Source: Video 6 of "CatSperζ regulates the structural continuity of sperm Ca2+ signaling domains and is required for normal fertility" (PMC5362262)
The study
The authors study CatSperz (Tex40), a testis-specific gene they investigate in connection with CatSper, the calcium channel of the sperm tail. They compare sperm from mice lacking the gene with sperm from heterozygous mice.

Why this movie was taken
It is part of the tests of how sperm move in thickened medium. Mouse epididymal sperm were incubated for 90 min in capacitating medium (HTF), then left to disperse for 10 min at 37°C in HEPES-HTF with methylcellulose (MC), which raises viscosity, and filmed within the next 5 min. Top row (A): CatSperz+/-; bottom row (B): CatSperz-/-. Columns: 0.3% (left), 0.4% (middle), 0.5% (right) MC. Light microscopy with no fluorescent marker; the sperm swim freely. Recorded at 50 fps as 2 s movies; the file has many repeated frames, so playback time is not real time. No clock or scale bar. Caution: the top middle and top right panels look the same in the first and last frames; whether they are separate recordings is unsure.

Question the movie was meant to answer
How do capacitated sperm of each genotype move, and how do their tails move, at each methylcellulose concentration?

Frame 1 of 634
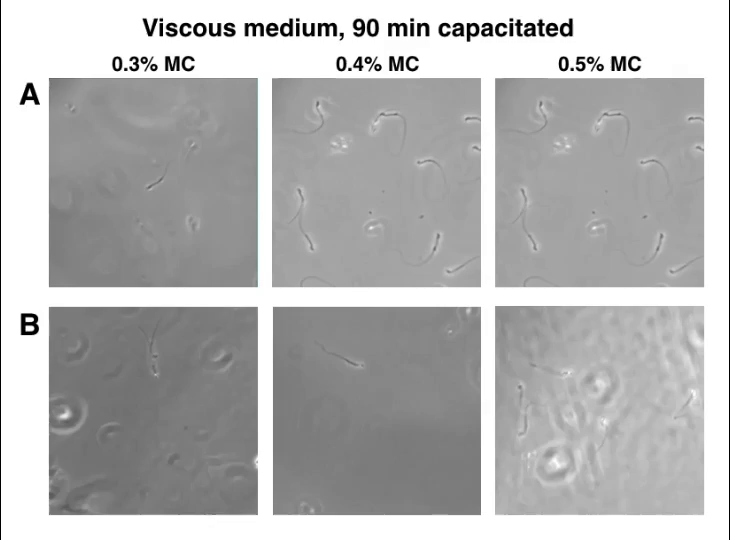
Each mouse sperm is a self-propelled cell: a hooked head carries the DNA, a midpiece packed with mitochondria follows, and a long, thin principal piece completes most of the tail. Dynein motors slide the axoneme's microtubules against one another, and because the sliding is restrained and switches sides, the tail bends in waves. From other work, capacitation raises internal pH and activates cAMP/PKA signalling. CatSper in the principal piece then admits Ca2+, which drives the deep, asymmetric bends of hyperactivation, thought to help sperm push through viscous oviduct fluid. Methylcellulose raises that mechanical load here, testing whether tails lacking CatSperz can still bend and drive the cell forward.

At the start, the heterozygous sperm in the 0.4% and 0.5% panels hold tails curved into deep C and J shapes, though these panels look identical and may count as one observation. The lone in-focus heterozygous sperm at 0.3% is only gently bent. The CatSperz-null sperm at 0.4% and several at 0.5% look straighter, particularly along the midpiece. At 0.3%, what looks like one null cell with a forked tail is probably two sperm in tandem: a second head-like knob lies behind the first head, and two tails diverge behind it. A single instant catches only one phase of each beat, so neither motility nor a genotype difference can be judged yet.

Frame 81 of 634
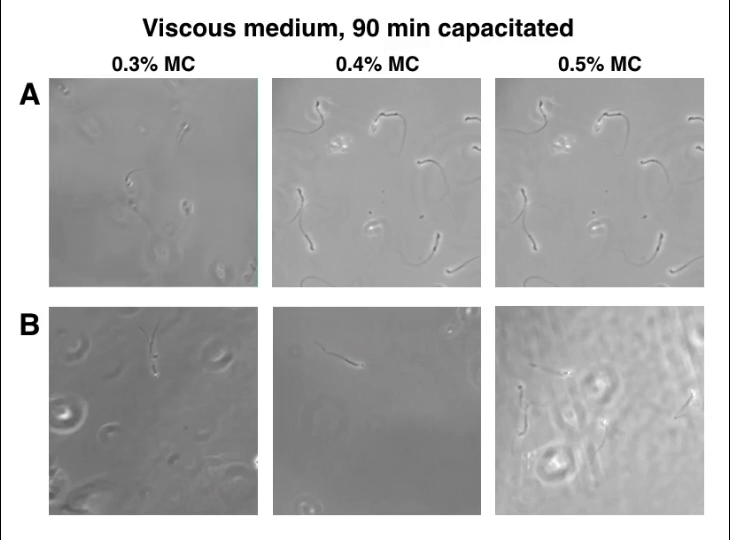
The heterozygous sperm at 0.3% MC is motile, bending its flagellum strongly and changing its orientation against the viscous load. It starts gently curved, extends almost straight while its head edges forward, then folds its front end back into a tight hook and loop. It next shrinks to a small, broken profile, probably because it rolls or pitches out of the focal plane, then reappears straight and hooks again about 28 frames later, roughly 0.9 s if the clip's 60 frames span its 2 s. The second hook turns to the opposite side in view, which fits either a roll between the two or a true switch of bend side. Neighbouring cells and specks all drift one way together, the more blurred ones fastest, but this sperm's head does not go with them, so its own axoneme probably drives its motion. The repeated deep hooks fit the high-amplitude bending of hyperactivation, in which CatSper-mediated Ca2+ entry is known to favour asymmetric dynein-driven bends, but a tilted tail could exaggerate the curve. Another sperm below it comes partly into focus with an extended tail.

The other five panels, both genotypes, show no change. Such uniform stillness probably means that those clips have not begun playing, so it says nothing about null-sperm motility.

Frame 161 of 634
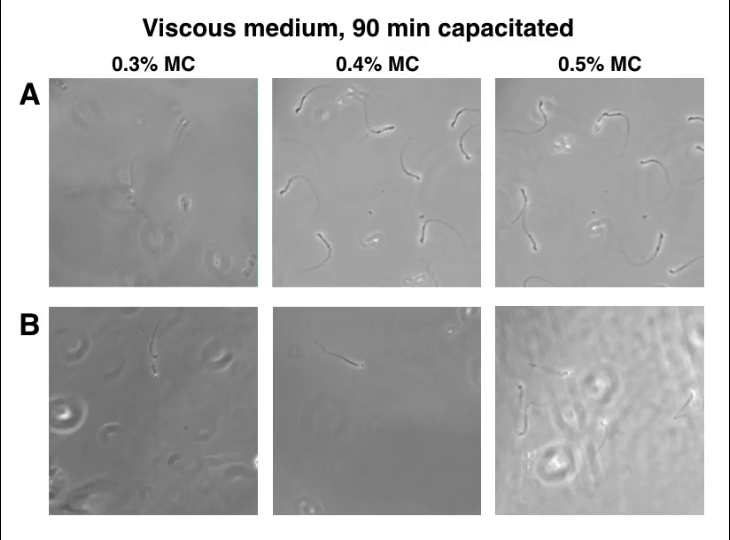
The heterozygous sperm at 0.4% MC are now beating vigorously, so the axoneme can still bend the tail deeply against this load. Over successive views several cells turn through large angles: the right-hand cell keeps its tail curved to the same side while its head swings from one end of the arc toward the other, and the lower-right cell also turns sharply. The small specks among them stay put, so the sperm, not drifting fluid, produce this motion. A persistent one-sided bend fits hyperactivation, in which Ca2+ entering through CatSper probably biases dynein activity, turning cells more than propelling them straight. The two crossed sperm on the left also separate, though sparse sampling hides individual beats.

At 0.3%, the heterozygous tail unbends from its hook and then freezes, probably because its clip ended. The 0.5% and all null panels remain unchanged, supporting playback one panel at a time; null motility is still untested.

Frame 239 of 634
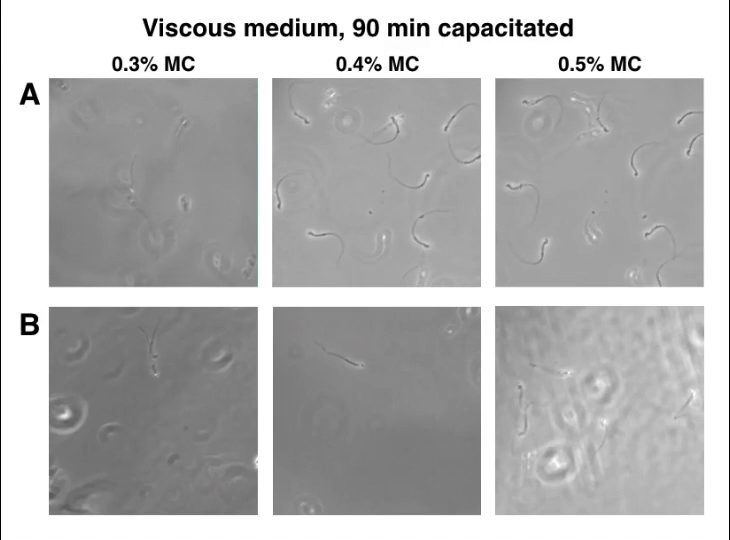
The heterozygous sperm keep swinging their heads through wide arcs around strongly curved tails. In the 0.4% panel, the lower-left cell pivots while keeping its concave side the same, and the right-hand cell closes into a deep C before the clip freezes. In the 0.5% panel, motion starts late: the lower cell of the crossed left pair swings its head from pointing down, to sideways, to up, and the pair separates. This sustained one-sided bend fits hyperactivation, probably with Ca2+ biasing dynein activity, and it turns cells more than it carries them forward.

However, the 0.5% sperm repeat, frame for frame and 90 frames later, the poses the 0.4% sperm held, among specks in identical places. The two panels are the same recording, so they give one observation of heterozygous beating, not evidence that it withstands both loads; which label is right cannot be told. The null clips remain still, leaving the genotype comparison open.

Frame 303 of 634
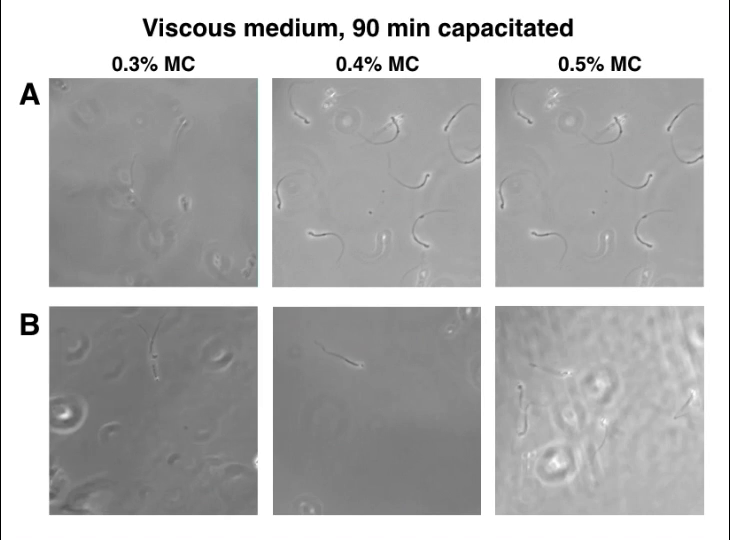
The heterozygous sperm finish their clip by turning on the spot rather than travelling far. At least five cells in the 0.5% panel rotate counterclockwise by roughly a quarter turn or more, each keeping its tail bent to one side, while the specks stay put. The central cell's head swings from pointing down to pointing right and up. A sustained bend toward one side would turn a cell this way, as expected if Ca2+ entry through CatSper biases dynein activity, but only while the cell does not roll. These heads keep an even brightness and the bend never changes side, so the cells are probably not rolling. In other work, free mouse sperm that stop rolling circle according to which face of the head lies up, and one face always gives counterclockwise paths [PMC4354980]. The shared direction therefore probably reflects cells lying flat at a surface with the same side up, though partly stuck heads could also favour pivoting. The clip then freezes in the same poses as the 0.4% panel, of which it is a replay.

In the null 0.3% panel, the in-focus sperm show their first change: the leading head shifts slightly and its front end straightens. That hints at motility, but no beat can yet be judged. The other null sperm are unchanged.

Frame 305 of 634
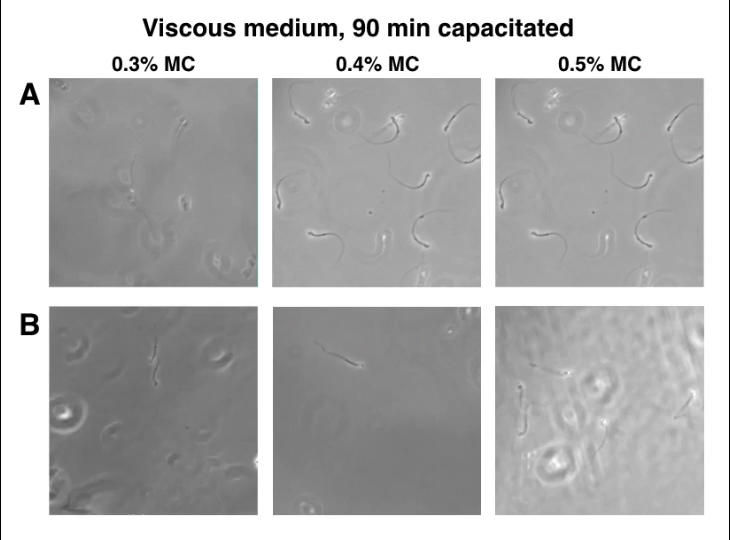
The CatSperz-null sperm at 0.3% MC are motile: within this brief step two cells lying in tandem both change shape, and the leading head edges forward by a fraction of the head-midpiece length, while most out-of-focus neighbours hold their places. The movement is therefore probably powered by their own axonemes rather than by flow. The leading cell goes from nearly straight with a bright head to a shallow S with a dark head, and the follower's head swings to one side. A joint change in curve and head brightness is what a cell turning about its long axis would show, as well as what a beat would show, so the straight view may have been a bent tail seen edge-on.

Dynein therefore still bends these tails under load, but one brief step cannot show how deep or how one-sided the null bends are. The two diverging tails that looked like a fork have swung closer into line behind the two cells. The other null sperm have not changed.

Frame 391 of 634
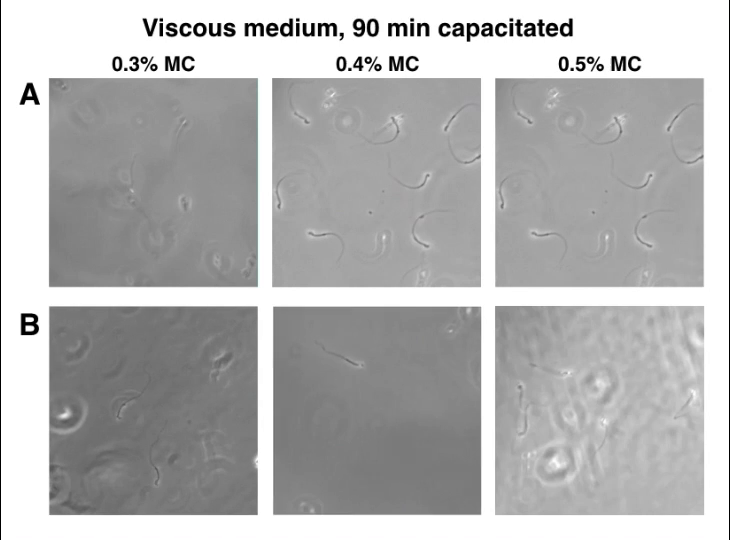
The CatSperz-null sperm at 0.3% MC swim forward against the viscous load. The two tandem sperm separate: the leading cell advances head-first by nearly twice its visible length on an almost straight course, and the follower veers to one side and advances by about one length, its head swinging as it goes. Most nearby out-of-focus cells hold their places, which argues against bulk flow.

The leading cell's front end bends repeatedly into hooks and S shapes, so its tail is not stiff. The hook turns to one side, then the other, about every 11 frames, and between hooks the cell often looks straight with a bright head. This is the pattern expected if the sperm rolls about its long axis, turning an edge-on bend into view on alternate sides, although a symmetrical beat with tilting could look alike. In other work, rolling lets mouse sperm keep a near-linear path even with an asymmetric beat [PMC4354980]. The null cells thus lack the sustained C held by the heterozygous cells pivoting in the 0.4%/0.5% recording, but their straighter path could come from rolling as well as from weaker Ca2+-dependent asymmetry. Even sperm with no CatSper keep a basal beat in other work [PMC2729922], and loss of the CATSPERζ-EFCAB9 pair leaves CatSper present in fragmented rows [PMC9205950]. The comparison rests on very few cells.

Both then freeze, probably at clip end; the 0.4% and 0.5% null sperm show no clear movement yet.

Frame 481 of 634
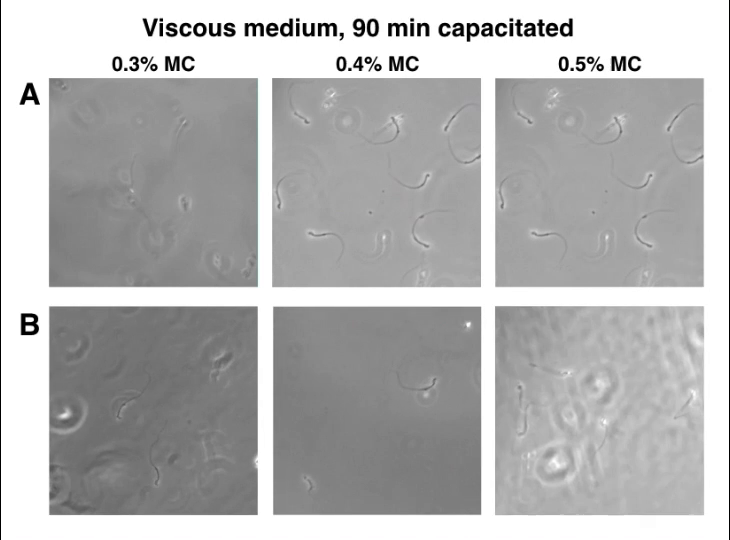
The CatSperz-null sperm at 0.4% MC also swims, so its axoneme still generates thrust against this labelled load. The in-focus cell advances head-first along a nearly straight path by more than its visible length. Its front end does not stay straight: a straight profile alternates with S shapes in which the head dips to one side. The head also switches between dark and bright, turning bright mainly in straight views. As at 0.3%, this fits a cell rolling about its long axis, with tilting as the alternative, and rolling would keep an uneven beat from turning the cell in circles. A second, out-of-focus sperm moves on a different course to meet it, which argues against bulk flow carrying both.

Only in the last few frames of the clip, as the two cells overlap, does the first sperm bend into a deep J or U with its front end turned aside. Null flagella can therefore bend deeply, at least briefly. Contact, steering or rotation into a more revealing view could explain the bend. The cell then freezes, probably at clip end, so we cannot tell whether it sustains the bend as the pivoting heterozygous cells did. Null sperm at 0.5% remain still and untested.

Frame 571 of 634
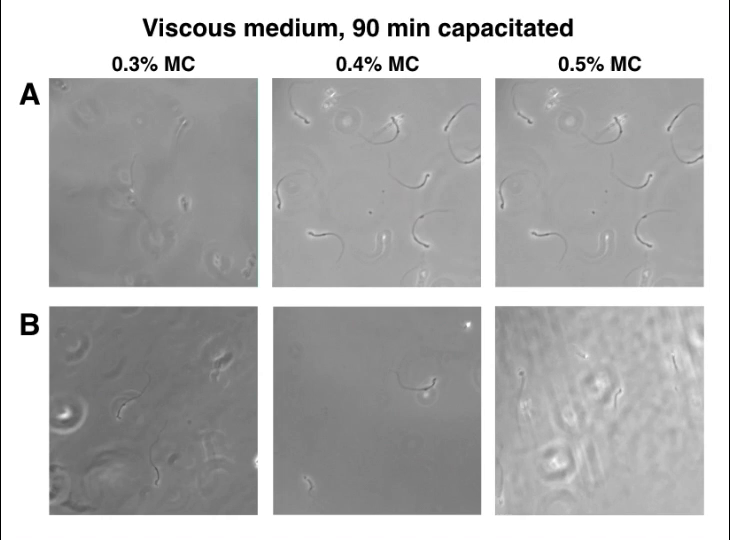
The CatSperz-null sperm remain motile at 0.5% MC, so null axonemes have now been seen to generate propulsion at all three labelled viscosities. The upper sperm turns from facing right to facing up and advances head-first before pitching end-on and reorienting again; the right-hand sperm moves upward, and the central one changes heading repeatedly but ends up above its starting point. Near the left edge one sperm swims downward past a blurred cell while its neighbour mostly rocks in place. These different courses, past large out-of-focus bodies that hold still, argue against bulk flow.

Null tails show gentle curves and brief sharper bends, but no sustained deep C like the heterozygous cells. Their heads flicker between bright and dark, even in the cell that stays in place, and their profiles keep changing, so they probably roll or tilt, which could hide bends and also average out an asymmetric beat. The lack of steady pivoting therefore fits weaker Ca2+-dependent asymmetry, continued rolling, or both; Ca2+ was not measured. These sperm then freeze, probably at clip end. Because the heterozygous 0.4% and 0.5% panels are one recording, viscosity-matched comparison at these loads is insecure.

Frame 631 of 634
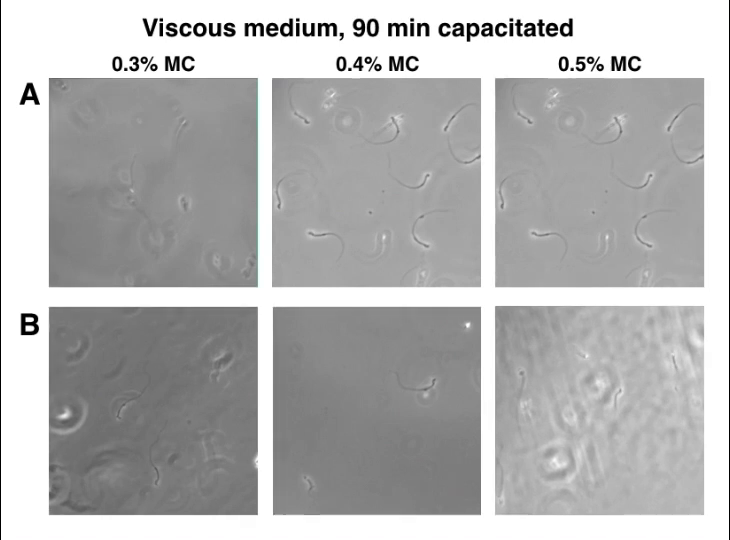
No sperm of either genotype changes position or tail shape over this interval. All six clips have ended, so this stillness does not mean the cells lost motility or ran out of ATP. The held poses are single beat phases, and the J-shaped null sperm at 0.4% is not evidence of a sustained bend.

Taken together, the movie shows that CatSperz-null axonemes still bend and propel cells at all three labelled methylcellulose levels, with changing bends that include brief hooks. Heterozygous sperm in the 0.4%/0.5% recording hold deep one-sided bends that turn them more than they advance them. That difference could reflect weaker Ca2+-dependent dynein asymmetry in the null tail, but the null cells also appear to roll while the pivoting heterozygous cells do not, and rolling alone can straighten an asymmetric swimmer's path. Ca2+ was not measured. With few cells, and heterozygous 0.4% and 0.5% panels that are one recording, the movie cannot show how the genotype difference depends on viscosity.

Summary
Mouse sperm swim when dynein slides axonemal microtubules and bends the tail. From other work, capacitation lets CatSper admit Ca2+, which makes bends deep and asymmetric (hyperactivation); methylcellulose adds load. The six clips play in turn, about 60 frames each, so frame numbers give playback order, not biological time; each clip lasts about 2 s.

By frame 81 the heterozygous sperm at 0.3% has twice folded its front end into a hook, probably tilting out of focus between. Between frames 121 and 271, heterozygous cells labelled 0.4%, then 0.5%, turn on the spot around deep, one-sided curves, several by about 140–250° within one clip. The two panels match frame for frame and are one recording.

CatSperz-null sperm swim at 0.3% (frames 303–361), where two cells in tandem separate and advance head-first, the leader bending into hooks on alternating sides; at 0.4% (391–451), where one advances nearly straight, then forms a J; and at 0.5% (481–541), where several advance or reorient. Null axonemes therefore still generate thrust under load. Stillness afterwards is clip end, not lost motility.

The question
The movie answers this partly. Heterozygous sperm in the 0.4%/0.5% recording hold deep C-shaped bends and pivot more than they progress; the 0.3% cell also bends strongly (frames 49–83). Null sperm remain motile at every labelled concentration and mostly progress, with bends that change shape and side instead of being held; hooks at 0.3% and the J at 0.4% show that deep bending is possible. This fits reduced Ca2+-dependent asymmetry, but Ca2+ was not measured, and apparent rolling of the null cells is an alternative reason for their straighter paths. In other work, loss of the CATSPERζ-EFCAB9 pair fragments the CatSper rows, and mutant sperm fail to increase their lateral tail excursion on capacitation [PMC9205950]. The effect of viscosity is not answered: the heterozygous 0.4% and 0.5% panels are duplicates, few cells are in focus, there is no scale bar, and sampling is too sparse for reliable beat frequency or speed.

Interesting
1. Heterozygous sperm turn in a shared counterclockwise direction (frames 121–271). In other work, non-rolling free mouse sperm circle counterclockwise with one face of the head up and clockwise with the other [PMC4354980], so these cells may lie flat with the same face up. The shared turning is certain; the cause is not. Filming from above and below while tracking head-hook orientation, near and far from the surface, would test it.

2. The null sperm at 0.4% forms a J as it overlaps another cell (frames 449–451). Residual CatSper activity, another Ca2+ source, contact or a roll into view could produce it. Confidence is low, from one cell. Ca2+ imaging with a CatSper inhibitor, comparing isolated and touching sperm, would help to separate these.

3. Null sperm flicker between bright and dark at all three levels, and at 0.3% the hook changes side about every 11 frames, suggesting that they roll, whereas pivoting heterozygous cells keep one profile and an even brightness. Rolling lets an asymmetric beat yield a near-linear path [PMC4354980], and in bovine sperm thicker medium suppresses it [PMC8387022], so rolling could account for part of the genotype difference. Whether CatSper controls rolling is disputed in other work. Confidence is moderate at 0.3%, lower elsewhere, since tilting or a symmetrical beat also fits; high-speed 3D tracking in matched viscosity could decide.

